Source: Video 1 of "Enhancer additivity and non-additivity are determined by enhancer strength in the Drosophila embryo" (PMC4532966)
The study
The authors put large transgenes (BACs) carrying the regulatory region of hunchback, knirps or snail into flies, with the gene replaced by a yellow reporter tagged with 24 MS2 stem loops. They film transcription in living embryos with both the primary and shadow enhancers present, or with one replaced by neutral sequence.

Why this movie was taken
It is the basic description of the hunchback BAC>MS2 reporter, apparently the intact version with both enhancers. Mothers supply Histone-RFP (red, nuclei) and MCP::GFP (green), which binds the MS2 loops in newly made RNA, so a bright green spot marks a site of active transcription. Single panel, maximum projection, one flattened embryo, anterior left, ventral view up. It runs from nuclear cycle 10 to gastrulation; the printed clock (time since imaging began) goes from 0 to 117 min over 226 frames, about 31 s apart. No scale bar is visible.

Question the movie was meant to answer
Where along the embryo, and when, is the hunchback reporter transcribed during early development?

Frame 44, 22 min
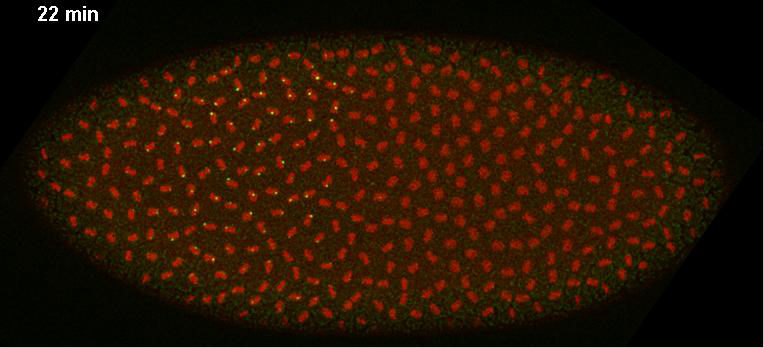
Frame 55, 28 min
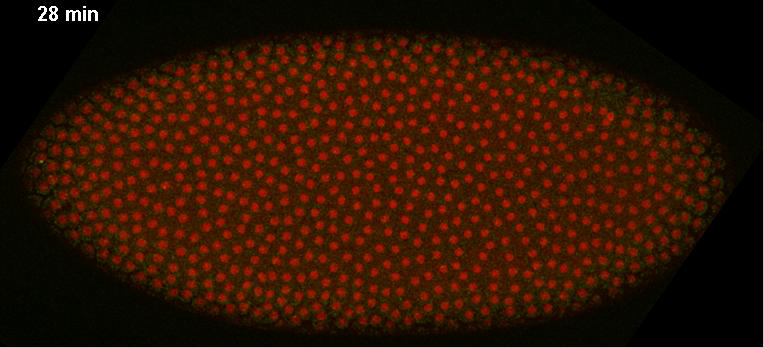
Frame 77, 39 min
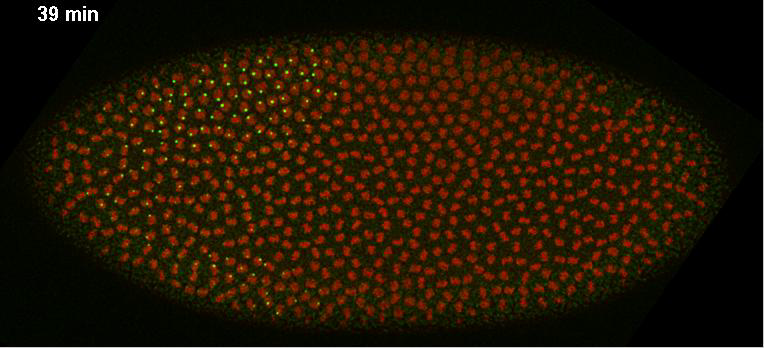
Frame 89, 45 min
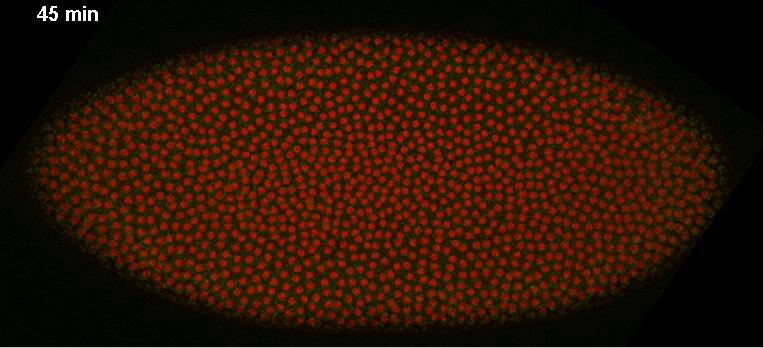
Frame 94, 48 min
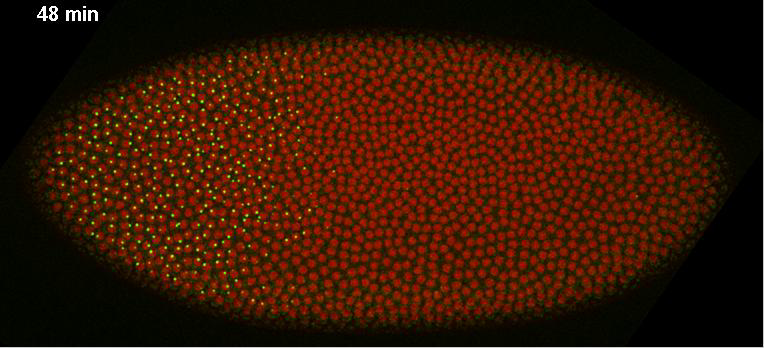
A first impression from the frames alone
MCP::GFP haze on dividing chromosomes is confined to the former hunchback domain. Seen: diffuse MCP::GFP is raised anteriorly at frame 84, with a limit near the earlier transcription border, while posterior division figures lack it; it fades as nuclei re-form. Established: nascent transcription is usually interrupted at mitosis. Inference: MS2-tagged RNA, released or still nuclear when the envelope opened, may be held near chromosomes or spindles. This would make mitosis a moment when accumulated reporter RNA becomes visible. A comparable restricted haze was not obvious in the sampled earlier mitoses, which fits less accumulated RNA.

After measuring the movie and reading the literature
Reporter glow lingers between separating chromosomes at mitosis
In one hunchback-reporter embryo, the bright transcription spots dissolve at the last synchronous mitosis into a faint glow beside the chromosomes and then between the separating daughter sets, about three times stronger where the reporter had been active than where it had not.

Limits first: no embryo without MS2, no yellow FISH and no spindle marker were available, and the one weak-reporter embryo, knirps, did not show the midzone signal. The position of the signal is measured; its identity as RNA is inferred.

Each mitosis of the early fly embryo cuts transcription short. Late in cycle 13, spots fill the anterior domain of this hunchback-reporter embryo. At frame 70, spot-free parts of anterior and posterior nuclei look alike. As chromosomes condense, spots dissolve and a faint MCP::GFP figure appears around each plate. It declines over nearly the same stretch of the axis as spots per nucleus, with its half-way point about 30 px further anterior. At metaphase it is hollow, with more signal on either side of the plate than along it.

In anaphase it does not travel with the chromosomes. In sister pairs chosen from histone alone, midpoint green exceeds the flank in 60 of 71 domain pairs at frame 84, mean 8.0±0.9, and exceeds green on the chromosomes in 65 of 71. Posterior pairs are positive too (66 of 89) but at 2.4±0.4; 37 of 71 domain pairs pass the level that 5 of 89 posterior pairs pass. Bars fade by frames 86-88.

The first reader was right about a domain-limited haze, but it is not on chromosomes, posterior figures are weak rather than blank, and the previous mitosis has a fainter haze, without a resolved midzone.

The snail embryo repeats it in early anaphase, 34 of 38 pairs inside (7.5±1.2) against 14 of 17 outside (2.9±1.0), but several later intervals show no difference. In knirps, the non-expressing anterior stays near zero, so anterior position alone is not the cause; but so does the stripe.

The best reading is reporter RNA shed at mitosis with its MCP::GFP, briefly held in the spindle region. The MCP has no nuclear localisation signal, and background is even along the axis before mitosis, so free MCP may explain the floor but not the threefold difference. A dilute nuclear pool of finished RNA is not excluded.

The source passages and Figs 1, 2, 3, 5 and Fig. 1 supplement 1 deal with spots or interphase FISH. The nearest opened paper states that nascent transcripts abort at mitosis; what is left as new is where the label goes. The 1991 paper most likely to contain part of this could not be opened. Deciding tests: MS2-free siblings, and 5' and 3' yellow smFISH with a spindle marker at cycle 13 anaphase.

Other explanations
1. Free MCP::GFP filling the spindle region when the envelope opens, no RNA (about 10% as the whole cause). FOR: posterior pairs are also mostly positive (66/89 at frame 84), as are knirps non-expressing posterior pairs (42/51, 113->117). AGAINST: non-spot green is equal fore and aft before mitosis (26.97 vs 27.06) but the mitotic signal is threefold higher anteriorly, and in snail follows another axis. It probably makes the floor.
2. RNA stuck to chromosomes (under 5%). AGAINST: midpoint exceeds chromosomes in 65/71 pairs at frame 84; chromosome-minus-flank is at or below zero.
3. Completed RNA accumulated in the nucleoplasm and revealed at mitosis (about 17%). AGAINST: no spot-free excess at frame 70. Not excluded: masking spots removes much of each nucleus, and a dilute pool could be missed.
4. Bleed-through, projection, focus or compression (under 5%). AGAINST: equal red posteriorly; green is highest where red is lowest.
5. Binding to midzone microtubules versus passive trapping: cannot be told.

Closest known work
Nearest opened: PMC9667882 (passages), hbP2-MS2 with RNAPII imaging; states that nascent transcripts are aborted on entering mitosis. Same: loss of nascent signal at mitosis. Left as new: where the labelled material goes through metaphase and anaphase.
PMC8491657 (passages): a persistent envelope encloses the spindle in fly neuroblasts, and it states the envelope is maintained in syncytial embryos; its diffusion barrier is lost at prometaphase. Same: a possible compartment. Differs: proteins, neuroblasts; the lost barrier argues against simple sealing.
PMC3989599 (passages): mitosis limits early transcription and splicing; no RNA localisation in passages read.
PMC8077512 (searched for mitosis and spindle words): single hb reporter mRNAs; mitosis only as future work.
PMC2755073 (Shermoen & O'Farrell 1991): not openable; most likely to hold part of this.
PMC7982776: not opened. Ten searches found no MS2 RNA in the anaphase midzone.

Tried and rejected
Mutual-nearest-neighbour pairing gave a positive at frame 82 (11.5±1.2, n=21) but nothing or negatives at 84-86 (-3.4±1.5, n=15); it picked abnormally close pairs, and plate-to-daughter matching replaced it. Nucleus-centred contrast is negative in anaphase. The threshold bar test was negative in snail and knirps. Knirps stripe sister pairs negative; the earliest ones (108->112, 109->113) may be mis-timed, still with spots. nc12 pairs were few and poorly matched. Flux is not used as RNA yield because this is a display-scaled maximum projection.

